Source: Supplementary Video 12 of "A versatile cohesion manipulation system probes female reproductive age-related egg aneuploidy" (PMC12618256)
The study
The authors engineered mice whose REC8, a meiosis-specific cohesin subunit, carries an FKBP12 F36V-mClover3 tag, so that the small molecule dTAG-13 can target it for proteasomal degradation. They use live imaging of oocytes and eggs from young females to study chromosome cohesion and other factors relevant to reproductive ageing.

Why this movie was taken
It is the combined-treatment condition of a four-way comparison (DMSO, dTAG-13, Cytochalasin D, both drugs). A metaphase II-arrested REC8-FKBP12 F36V-mClover3 egg, matured in vitro, is treated with dTAG-13 to reduce REC8 and with Cytochalasin D to disrupt F-actin. Single panel; grey is H2B-mScarlet, marking the chromosomes/chromatids. REC8, actin and the spindle are not shown. Confocal stacks covered about 40 µm in 1.5 µm steps, every 6 min; whether frames are projections is not stated. The printed clock runs from 0 to 300 min, with 0 being the start of imaging. Scale bar 10 µm.

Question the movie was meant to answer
How do the chromosomes of an arrested egg behave over time when REC8 is targeted and F-actin is disrupted together, compared with either treatment alone or neither?

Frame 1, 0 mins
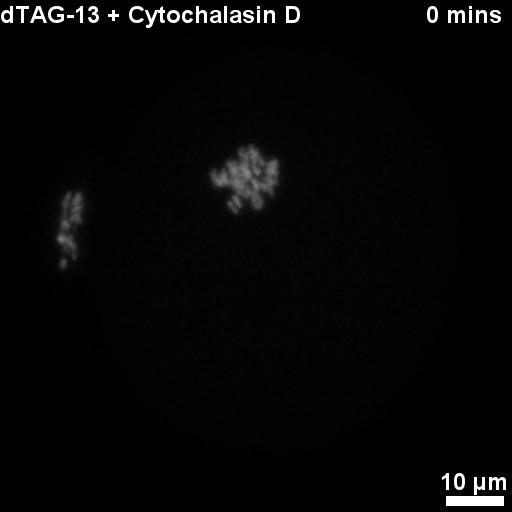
This is a mouse egg held at metaphase II, where cytostatic factor keeps APC/C low until fertilisation. Each chromosome is normally two sister chromatids joined mainly at the pericentromere by REC8 cohesin, the linkage that resists the pull of spindle microtubules on sister kinetochores. Actin normally keeps the spindle near the cortex, and F-actin also associates with the spindle and can influence chromosome movement. dTAG-13 should direct tagged REC8 to the proteasome without activating separase, while Cytochalasin D disrupts F-actin. The experiment therefore asks whether actin affects how chromatids behave once cohesion is weakened.

At the start, H2B marks two chromosome groups: a rosette roughly 12 µm across, and a narrow band lying further out. Meiosis I leaves a set in the egg and another in the first polar body, and the faint cytoplasmic H2B haze tells them apart: the rosette lies inside the egg's round outline, while the band sits just outside it in a dimmer compartment, so it is very probably the polar body's. The rosette could be a metaphase plate seen nearly along the spindle axis. Its chromosomes are condensed and gathered, and one at its margin shows two parallel rods, consistent with sisters still paired. Nothing is widely scattered, so any large-scale loss of cohesion is not yet evident; REC8 level itself is not visible here.

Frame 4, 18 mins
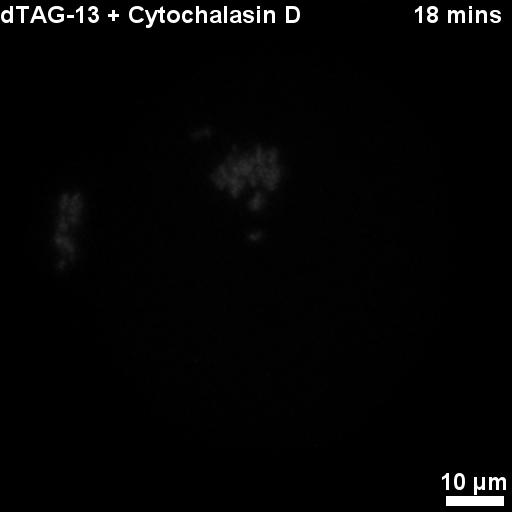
The egg's metaphase arrangement has begun to fail: by 6 min two isolated rods lie on opposite sides of the rosette. They are probably sister chromatids that lost REC8 linkage and were drawn by kinetochore microtubules toward opposite poles. The rods are about 15 µm apart when first seen, nearer 19 µm at 12 min and 20 µm at 18 min, so the outward movement is slowing, perhaps as they near the poles. They could have come from the paired rods at the margin, but they cannot be traced across the gap, and two unrelated escapees remain possible.

Most chromosomes stay together, which fits piecemeal cohesion failure rather than the synchronous separation of anaphase. From 12 min another piece protrudes from the rosette toward the rod on the egg's interior side. The outer set holds its place, supporting its identity as the polar body's. The H2B signal dims in both sets together, so this is probably imaging rather than chromatin loss. Opposed departures also suggest the spindle is tilted, not strictly end-on as I first proposed.

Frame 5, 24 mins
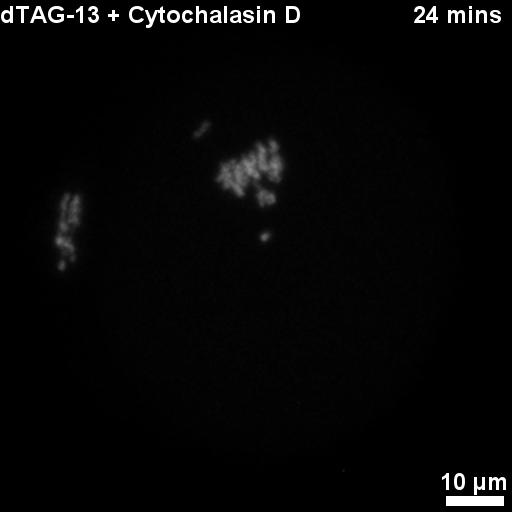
The egg keeps most of its chromosomes in a plate while a few chromatids stay outside it, so the arrest still has not given way to wholesale separation. The main set now appears as an oblique band of closely packed rods, with the two isolated rods on roughly opposite sides. This supports a tilted spindle whose plate is now closer to edge-on, with the strays probably near its poles. Their separation grows only to about 21 µm, extending the slowdown. One has swung round and the other looks compact, perhaps end-on, so both remain mobile.

The protruding piece is now a lobed clump, probably more than one chromatid, since it carries two to three times the H2B signal of either stray; a faint strand runs from it toward the plate. It has not moved closer to the nearby stray, so it may still be partly tethered or balanced by microtubules. Sharper imaging could account for some of this detail.

H2B signal recovers in both sets, confirming that the earlier dimming came from imaging.

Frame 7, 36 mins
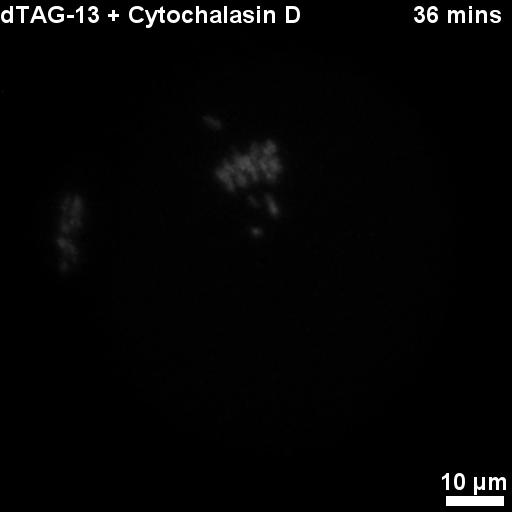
Cohesion failure is still piecemeal, but the chromatin beside the plate has now come apart. The lobed clump is intact at 30 min, and by 36 min its place is taken by two slender bodies about 3 µm apart, roughly parallel to the line joining the strays and clear of the plate. They are unequal: the fainter carries about as much H2B signal as a lone stray and is probably a single chromatid, while the brighter carries roughly twice that, so it is more likely a still-joined pair or two chromatids lying together. The split therefore looks like one chromatid parting from a small group, rather than two sisters letting go of each other. Both lie on the same side of the plate, as if pulled toward one pole.

The two strays hold about 20–21 µm apart, so their outward movement has stalled, as expected if poleward pull has run its course. They are not static: the far one turns again, and their joining line swings about 9° while the polar-body set stays put, hinting that the egg's spindle may be rocking slightly.

Most chromosomes remain in the plate, suggesting that their sisters are still linked or balanced. Both sets dim together again, so I read no chromatin loss into it.

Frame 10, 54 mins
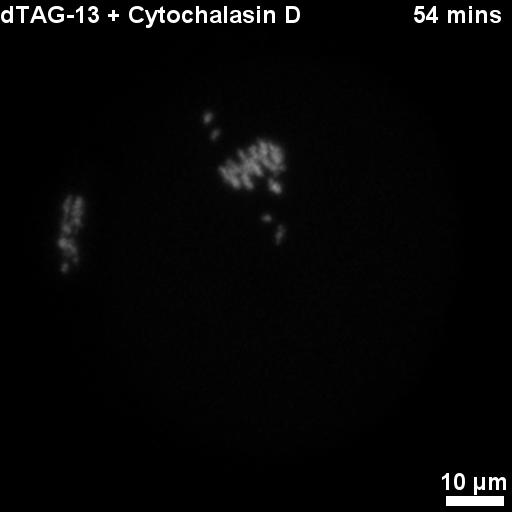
A second chromosome has probably lost its cohesion, while most of the egg's chromosomes stay balanced at the plate. Two compact bodies now lie toward each pole. On the far side of the plate, which faces the egg surface, an inner one appears at 42 min beside the stray; on the near side, which faces the egg interior, a slim chromatid moves away from the plate by 54 min, at a few tenths of a µm per minute. This two-and-two arrangement fits a second sister pair pulled apart by kinetochore microtubules, although neither chromatid's departure from the plate was caught.

The brighter body beside the plate goes the other way, moving back a little over 2 µm between 48 and 54 min. It looks two-lobed and carries two to three times a lone chromatid's H2B signal, so it may be a still-joined chromosome congressing.

The outermost strays reach about 23–24 µm apart, so the stall was not final. Their line swings back by about 10°, undoing the turn seen at 36 min, so the spindle axis is rocking rather than steadily rotating. It now lies roughly perpendicular to the plate, as a spindle axis should. The polar-body set holds its place.

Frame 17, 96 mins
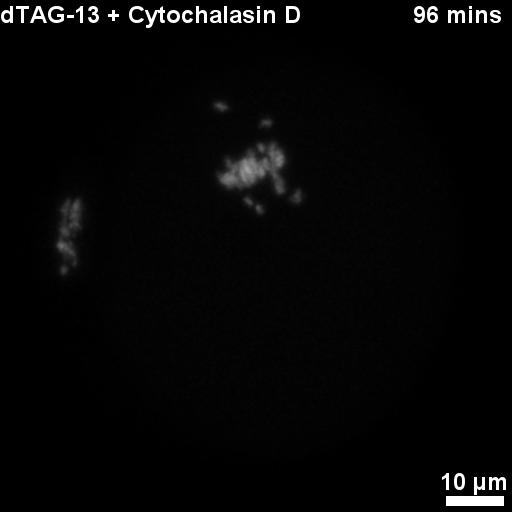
Loosened chromatids are now shuttling within the spindle rather than staying near the poles. The inner far chromatid returns to the plate's edge by 72 min. On the opposite side, the outermost stray moves 8–9 µm back toward the plate by 84 min, roughly 0.3 µm/min, while the far outer stray stays out. A chromatid without its sister can't hold stable tension, so Aurora kinase probably releases its microtubules and lets it be recaptured; in fly embryos, isolated chromatids go through such cycles of attachment and detachment after artificial cohesin cleavage (PMC6168270). Polar ejection could also contribute.

New bodies also detach: one stands clear of the plate's far side by 78 min, is bridged to the plate by another piece at 84 min and is free again by 90 min. Two small bodies lie a little over 2 µm apart on the near side by 96 min. One of these may be the returning slim chromatid.

The plate's neat parallel rods become less orderly, although H2B signal at 96 min is as strong as at 54 min. That is consistent with spreading cohesion loss but not synchronous anaphase. My two-and-two arrangement was transient, and the strays no longer mark the spindle axis. The polar-body set stays compact.

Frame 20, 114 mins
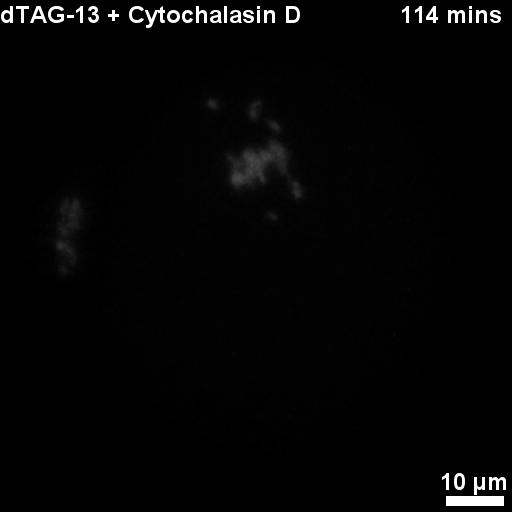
The spindle is now pulling single chromatids off the plate one after another, each moving independently. The best-followed one starts as a knob on the plate's far edge at 96 min, is free by 102 min, and travels about 3 µm per 6 min (roughly 0.5 µm/min) until it lies against the body already there at 108 min. By 114 min another piece stands off the same side, probably from the end that was protruding at 108 min. The two small near-side bodies part: one moves outward about 2 µm by 102 min and then stalls, while the other drifts back and is lost against the plate. Neighbours heading opposite ways are unlikely to be joined sisters; each probably responds to its own microtubule attachments.

The body beside the plate meets the dangling arm by 108 min, so a later two-lobed piece may combine both. The plate persists but is more ragged, though dimming in both sets blurs detail at 114 min. More bodies now lie on the far side than the near, unlike anaphase's even split. The polar-body set stays compact.

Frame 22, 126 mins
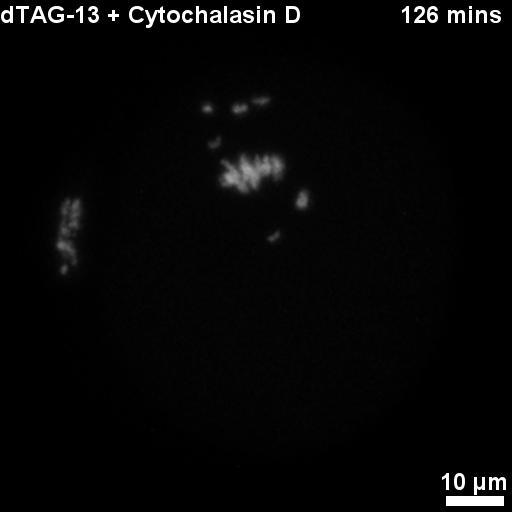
The spindle keeps pulling loosened chromatids poleward in short bursts. On the far side, the piece that had just left the plate travels nearly 4 µm by 120 min (about 0.6 µm/min), then slows. Near the opposite pole, the slim chromatid pauses until 120 min, then moves out about 3.5 µm by 126 min. Staggered starts argue for individual microtubule attachments rather than one anaphase signal.

Three far chromatin bodies now form a row roughly parallel to the plate and about 11–12 µm from its middle, with the slim chromatid a similar distance on the other side. The middle body of the row carries about twice the signal of its neighbours, so it probably holds the two far bodies that met at 108 min. Mouse metaphase II spindles are barrel-shaped with broad poles, so these bodies have probably reached the pole regions.

The two-lobed body loses its bridge to the plate by 120 min, moves off about 3.5 µm, then drifts partly back. A slim body also appears beyond the plate's far edge at 126 min, origin unseen.

The plate shows parallel rods again. Its disorder at 84–96 min was not just blur, because H2B signal was strong then, so many chromosomes have realigned.

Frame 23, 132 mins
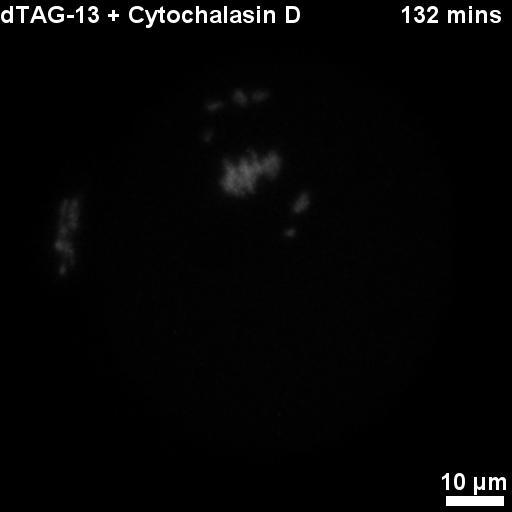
The spindle goes on rearranging the chromatids that have already come loose, and no new chromatin clearly leaves the plate. On the far side, the middle body of the row moves about 2 µm further out (roughly 0.3 µm/min), to about 13 µm from the plate's middle, while its neighbours shift only about 1 µm. My claim that these bodies had already reached the poles was therefore premature for at least this one. The slim body beyond the plate's far edge also moves about 1.5 µm outward.

Near the opposite pole, the slim chromatid slides about 3 µm parallel to the plate without getting further from it. The row opposite does not shift as rigid spindle rotation would predict, so this chromatid is probably switching microtubules or being carried across a broad pole.

The two-lobed body stays put, elongated but unsplit. Dimming in both sets softens the plate's rods, so I read no new disorder there.

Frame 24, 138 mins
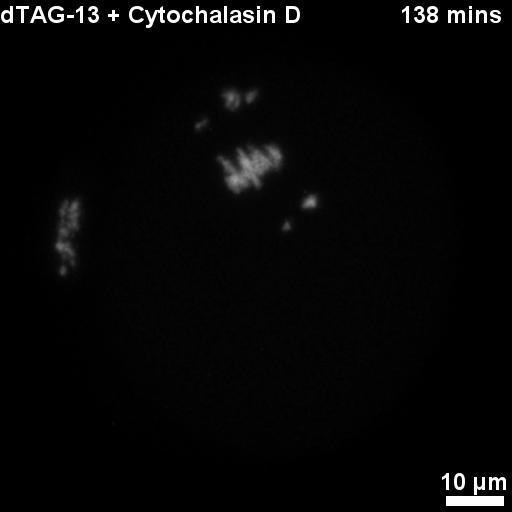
The spindle is regrouping loose chromatin near the far pole while most of the egg's chromosomes stay aligned. Four bodies there become three, and the middle one is now a larger clump with several strands. The simplest reading is that an outer member of the row moved about 3 µm sideways to join it, while the slim body beyond the plate's edge went on outward by about 2 µm. Alternatively, the outer member dropped back and the slim body rejoined the plate; 6 min sampling cannot exclude this. Microtubules focusing toward a shared pole region would gather chromatids without relinking them.

Near the opposite pole, the two-lobed body shifts about 1.5 µm and looks compact, probably because it has turned, while the slim chromatid moves back about 1.4 µm. These opposite motions still point to individual attachments.

As H2B signal recovers, the plate's parallel rods reappear, confirming that its soft outline at 132 min was imaging. One rod now projects from the plate's edge toward the far pole, perhaps the next to detach, but it remains connected.

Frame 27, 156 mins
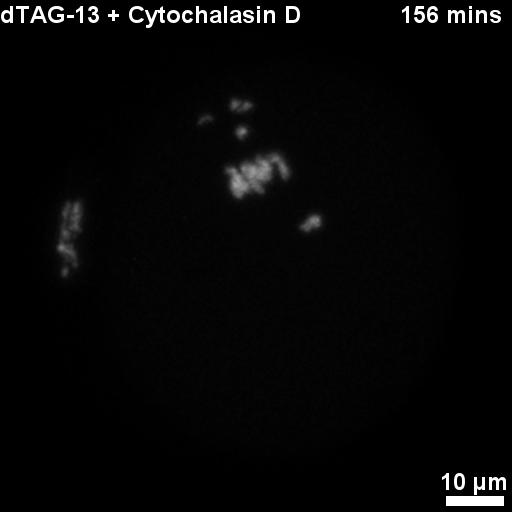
The spindle is now bringing loose chromatin back toward the plate, and no new piece clearly leaves it. One compact body leaves the far-pole clump by 144 min and by 156 min has come roughly 6 µm plateward from where the clump lay at 138 min (about 0.35 µm/min), stopping short of the plate. Two slim pieces remain side by side near the pole, so the grouping I described at 138 min was transient. The returning body carries about twice a lone chromatid's H2B signal, so it probably holds two chromatids moving together. A likely cause of return is that a kinetochore lost one attachment and was recaptured from the opposite pole, though polar ejection forces could also contribute.

On the near side, the two-lobed body moves about 3.5 µm after 150 min and meets the slim chromatid. They now look like one elongated body, but contact or overlap in depth is likelier than renewed cohesion.

The plate's protruding rod stays attached and shortens by 156 min, so my guess that it would detach next has not held. At the opposite end, a rod hooks toward the near side, still connected. Most chromosomes remain in the plate, so arrest persists without synchronous separation.

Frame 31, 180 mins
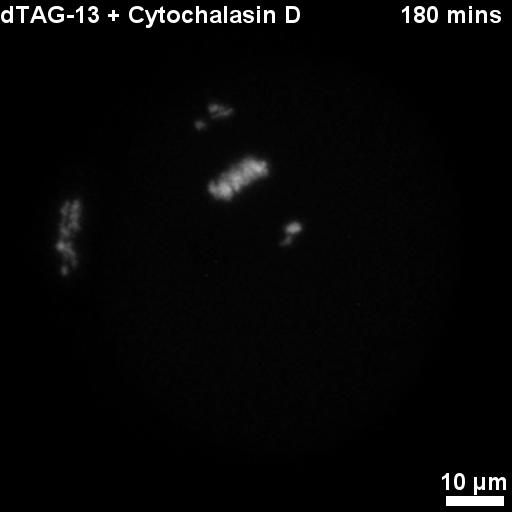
The spindle has gathered stray chromatin back in, and the egg's plate is tidier than at any time since chromatids began to scatter. The compact body that stopped short at 156 min covers about 3.5 µm between 162 and 168 min (roughly 0.6 µm/min), touches the plate and is indistinguishable from it by 174 min. Its H2B signal is about twice that of a lone chromatid, so it was probably recaptured as a still-paired chromosome or as two chromatids travelling together. The hooked rod folds in too, leaving a compact band roughly perpendicular to the line between the stray groups. Slight tilting could add to that neatness, and alignment doesn't show that cohesion returned.

On the near side, the merged bodies part to about 2.5 µm, supporting contact rather than relinking. Near the far pole, two slim pieces separate to about 5.5 µm, then two lie close again by 180 min.

Plate and strays together shift 2–3 µm toward the stationary polar-body set while the egg's faint outline stays put, so the whole spindle is probably drifting inside the egg. Weakened actin anchorage could allow this, but the plate of the companion DMSO egg drifts about as far over a similar time, so F-actin loss need not be the cause.

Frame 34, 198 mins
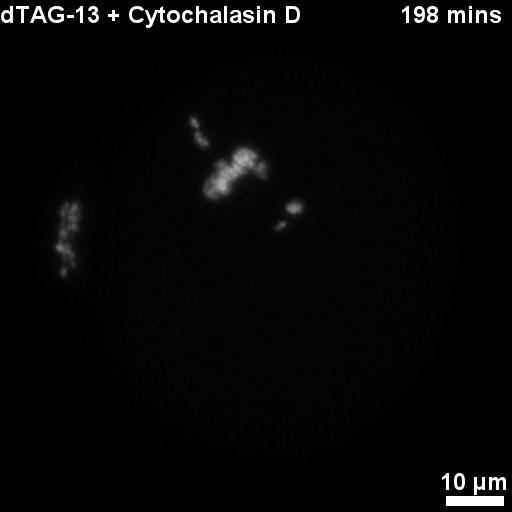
The egg's spindle is turning while its plate frays again. The line joining the two stray groups swings by about 15° and the plate turns the same way by a smaller amount, roughly 8°, while the polar-body set holds its place. The spindle is therefore probably turning, though not as a fully rigid body. Weakened actin anchorage could permit this, but the plate of the companion DMSO egg turns by up to about 20° over similar times, so I can't assign it to Cytochalasin D.

The tidy band at 180 min was transient, so the order I saw then did not mean lasting alignment. The plate narrows at its middle and broadens at both ends. One piece bulges from its far face by 192 min, and another from one end toward the near pole becomes nearly separate by 198 min. The far bulge may be a plate chromosome losing balance, or a piece lost from the far clump after 186 min. The latter would need about 10 µm in 6 min, much faster than earlier movements.

A slim far chromatid moves about 3 µm plateward, so recapture continues. The near bodies stay about 12 µm out.

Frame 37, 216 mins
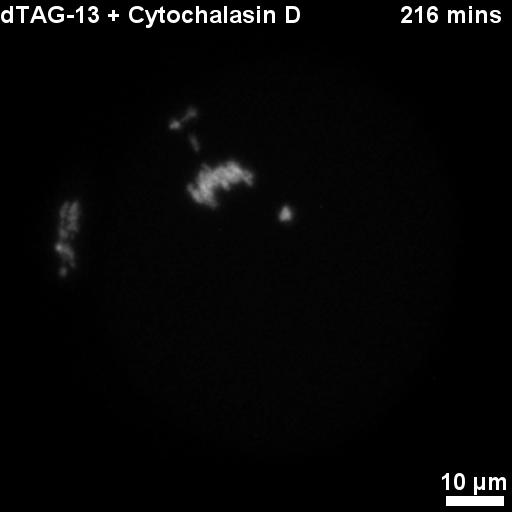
The egg's spindle keeps trading chromatids between poles and plate, with departures and returns occurring side by side. On the far side, a two-lobed piece comes apart: its compact part moves outward about 5 µm between 204 and 216 min (roughly 0.4 µm/min), leaving a slim rod between it and the plate. These may be two chromatids that were only touching, or sisters losing their last link. By 216 min a thin strand joins the compact part to the outermost body, perhaps a stretched arm or overlapping arms.

On the near side, the slim chromatid swings about 5 µm away from its neighbour and closer to the plate by 204 min, then disappears. It has probably rejoined the plate, whose nearest end broadens by 210 min, though a change of depth is possible.

The piece I called nearly separate at 198 min folds back against the plate. Most chromosomes stay there, but the plate becomes bowed, with rods projecting from it. It drifts about 2.5 µm toward the stationary polar-body set, whereas the line between stray groups barely turns, so coordinated spindle rotation isn't evident now.

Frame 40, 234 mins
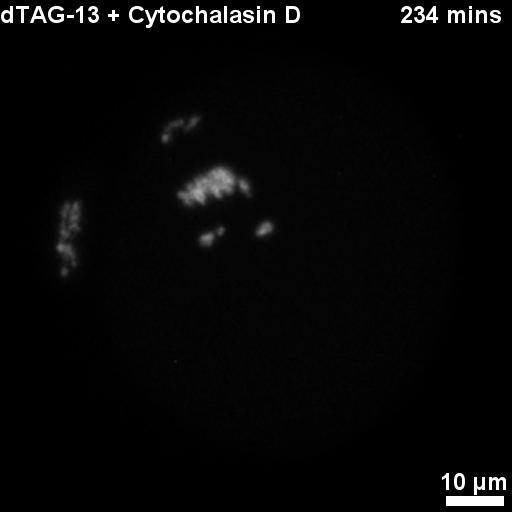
The egg's spindle sheds more chromatin toward the near pole, while the plate's own rods stay largely aligned. An elongated body stands just clear of the plate's near face by 222 min, moves out about 5 µm by 228 min (nearly 0.9 µm/min, among the fastest moves so far), then about 4 µm sideways by 234 min. It carries about twice a lone chromatid's H2B signal, so it's probably two chromatids or a still-joined pair. A small dangling piece seen at 228 min has left the plate by 234 min and is probably the one now beside it, unless the larger body split. At the plate's other end, a rod separates by 228 min but stays alongside.

The slim far rod joins the pole group by 222 min, and the strand there disappears. Movement toward the same pole as its former partner makes just-separated sisters less likely.

The original near stray swings about 14° around the plate while the far group hardly turns, so any whole-spindle turn is modest. The polar-body set stays still.

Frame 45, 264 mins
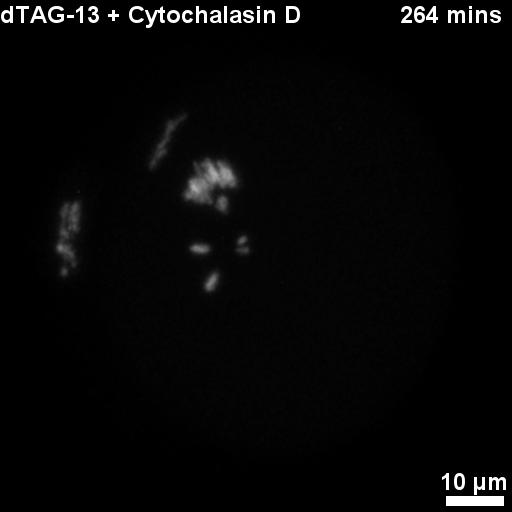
The egg's spindle is spreading its loose chromatids over a wider span while the plate keeps shedding them. A slim rod leaves the plate by 252 min and has probably moved about 4 µm poleward by 258 min, ending beside another small body by 264 min. Another piece now hangs at the plate's near face, barely attached if at all.

The larger near body moves about 4 µm plateward by 240 min and back by 246 min, consistent with attachments being lost and remade. The original near stray probably crosses sideways, then heads outward, though identities are uncertain where bodies meet at 246 min. The outermost body now lies about 17 µm from the plate's middle, so the near pole probably extends further than the 12 µm I inferred.

Far chromatin becomes a thin line about 10 µm long, probably several chromatids end to end. A compact piece beside it at 258 min is gone by 264 min, perhaps absorbed. Plate rods stay largely parallel; departures remain unsynchronised.

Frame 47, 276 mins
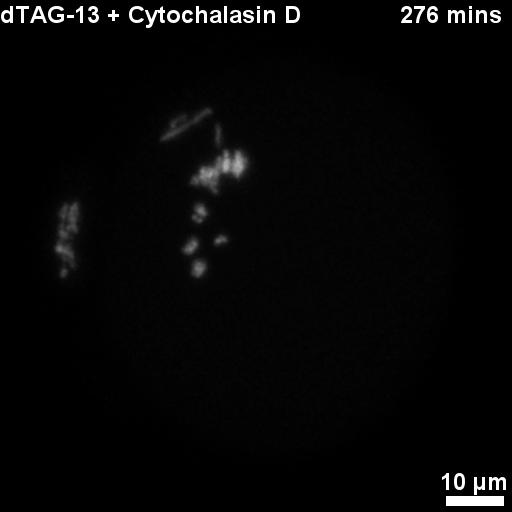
The egg's spindle keeps losing chromatin from the plate while turning and drifting. The line from the far group to the outermost near body swings about 13°, mostly after 270 min, but keeps its length of about 25 µm. The plate shifts about 3 µm, while the polar-body set holds its place. Much of the strays' movement is therefore carriage by the spindle. Weakened actin anchorage could permit this, but moderate drift and turning also occur in the companion DMSO egg.

The plate loosens at 270 min into two rod clusters, with chromatin trailing from its near face. By 276 min the clusters touch at a narrow waist and the hanging piece stands clear, lobed and bright enough to be more than one chromatid. By then nearly 40% of the egg's H2B signal lies outside the plate, against about 20% at 180–216 min. A slim rod also appears off the far face by 270 min, lying along the spindle axis; it could come from the plate or the far group.

The far line broadens and shortens, then thins again with a curled piece behind it. It may be a flat array seen edge-on, rather than chromatids end to end as I suggested. The two small near bodies move axisward and meet.

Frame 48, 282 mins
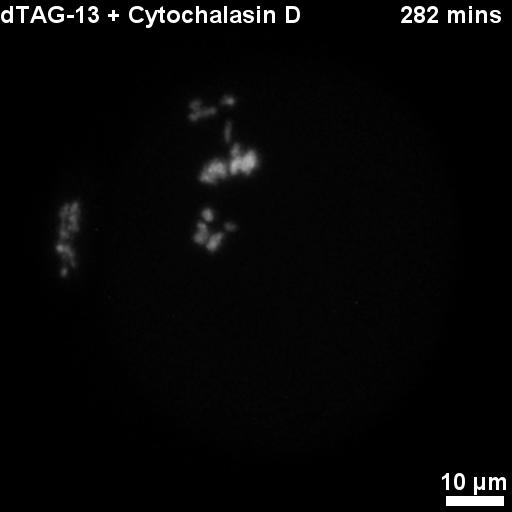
The egg's spindle has drawn its loose near-pole chromatin together while its plate divides side by side. Three near bodies move toward the plate, the outermost fastest, about 5 µm (nearly 0.9 µm/min), while the former hanging piece ends about 1 µm further from the plate. The group's span along the spindle axis halves to about 5 µm. Coordinated convergence suggests that the pole region is shortening or focusing, though separate recaptures remain possible. Tilt alone would probably also shorten the far side, which it doesn't.

The far line breaks into a branched piece and a compact body, confirming that it held several chromatids, though not how they were arranged.

The two plate clusters lose their narrow waist and are now separated by a thin gap across the plate. This is plate disorganisation, not anaphase, which would part sisters along the spindle axis. Trailing chromatin folds in, but a knob now protrudes toward the slim far rod. That rod shifts with the plate by about 1.5–2 µm away from the stationary polar-body set, consistent with spindle drift.

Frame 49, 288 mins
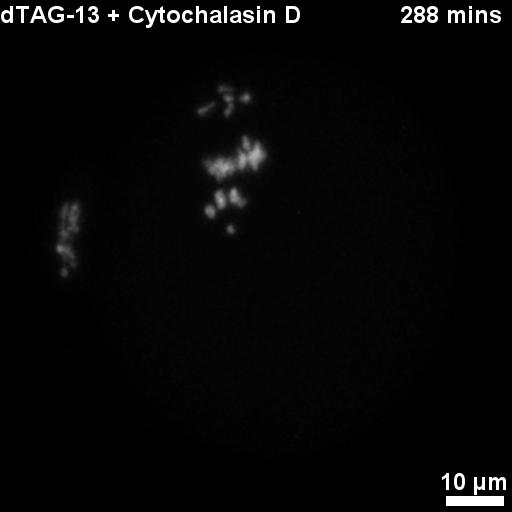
The egg's spindle is bringing most of its loose near-pole chromatin back toward the plate. The three larger near bodies move about 5 µm (nearly 0.9 µm/min), of which roughly 1.5 µm is shared drift with the plate, away from the stationary polar-body set. A small body, probably the dim one seen before, stays behind. That selective return weakens my idea of a shortening pole and favours kinetochores being recaptured from the opposite pole, though polar ejection could contribute.

On the far side, the slim rod leaves the space beside the plate and a similar rod appears in the pole group, implying roughly 4 µm of poleward movement. It could instead have joined the plate's knob, which is now longer. The branched piece resolves into separate slender pieces, probably individual chromatids.

The plate's gap narrows until its two clusters nearly touch again, so that split was not a lasting division. Its rods still splay, so renewed contact does not imply restored cohesion.

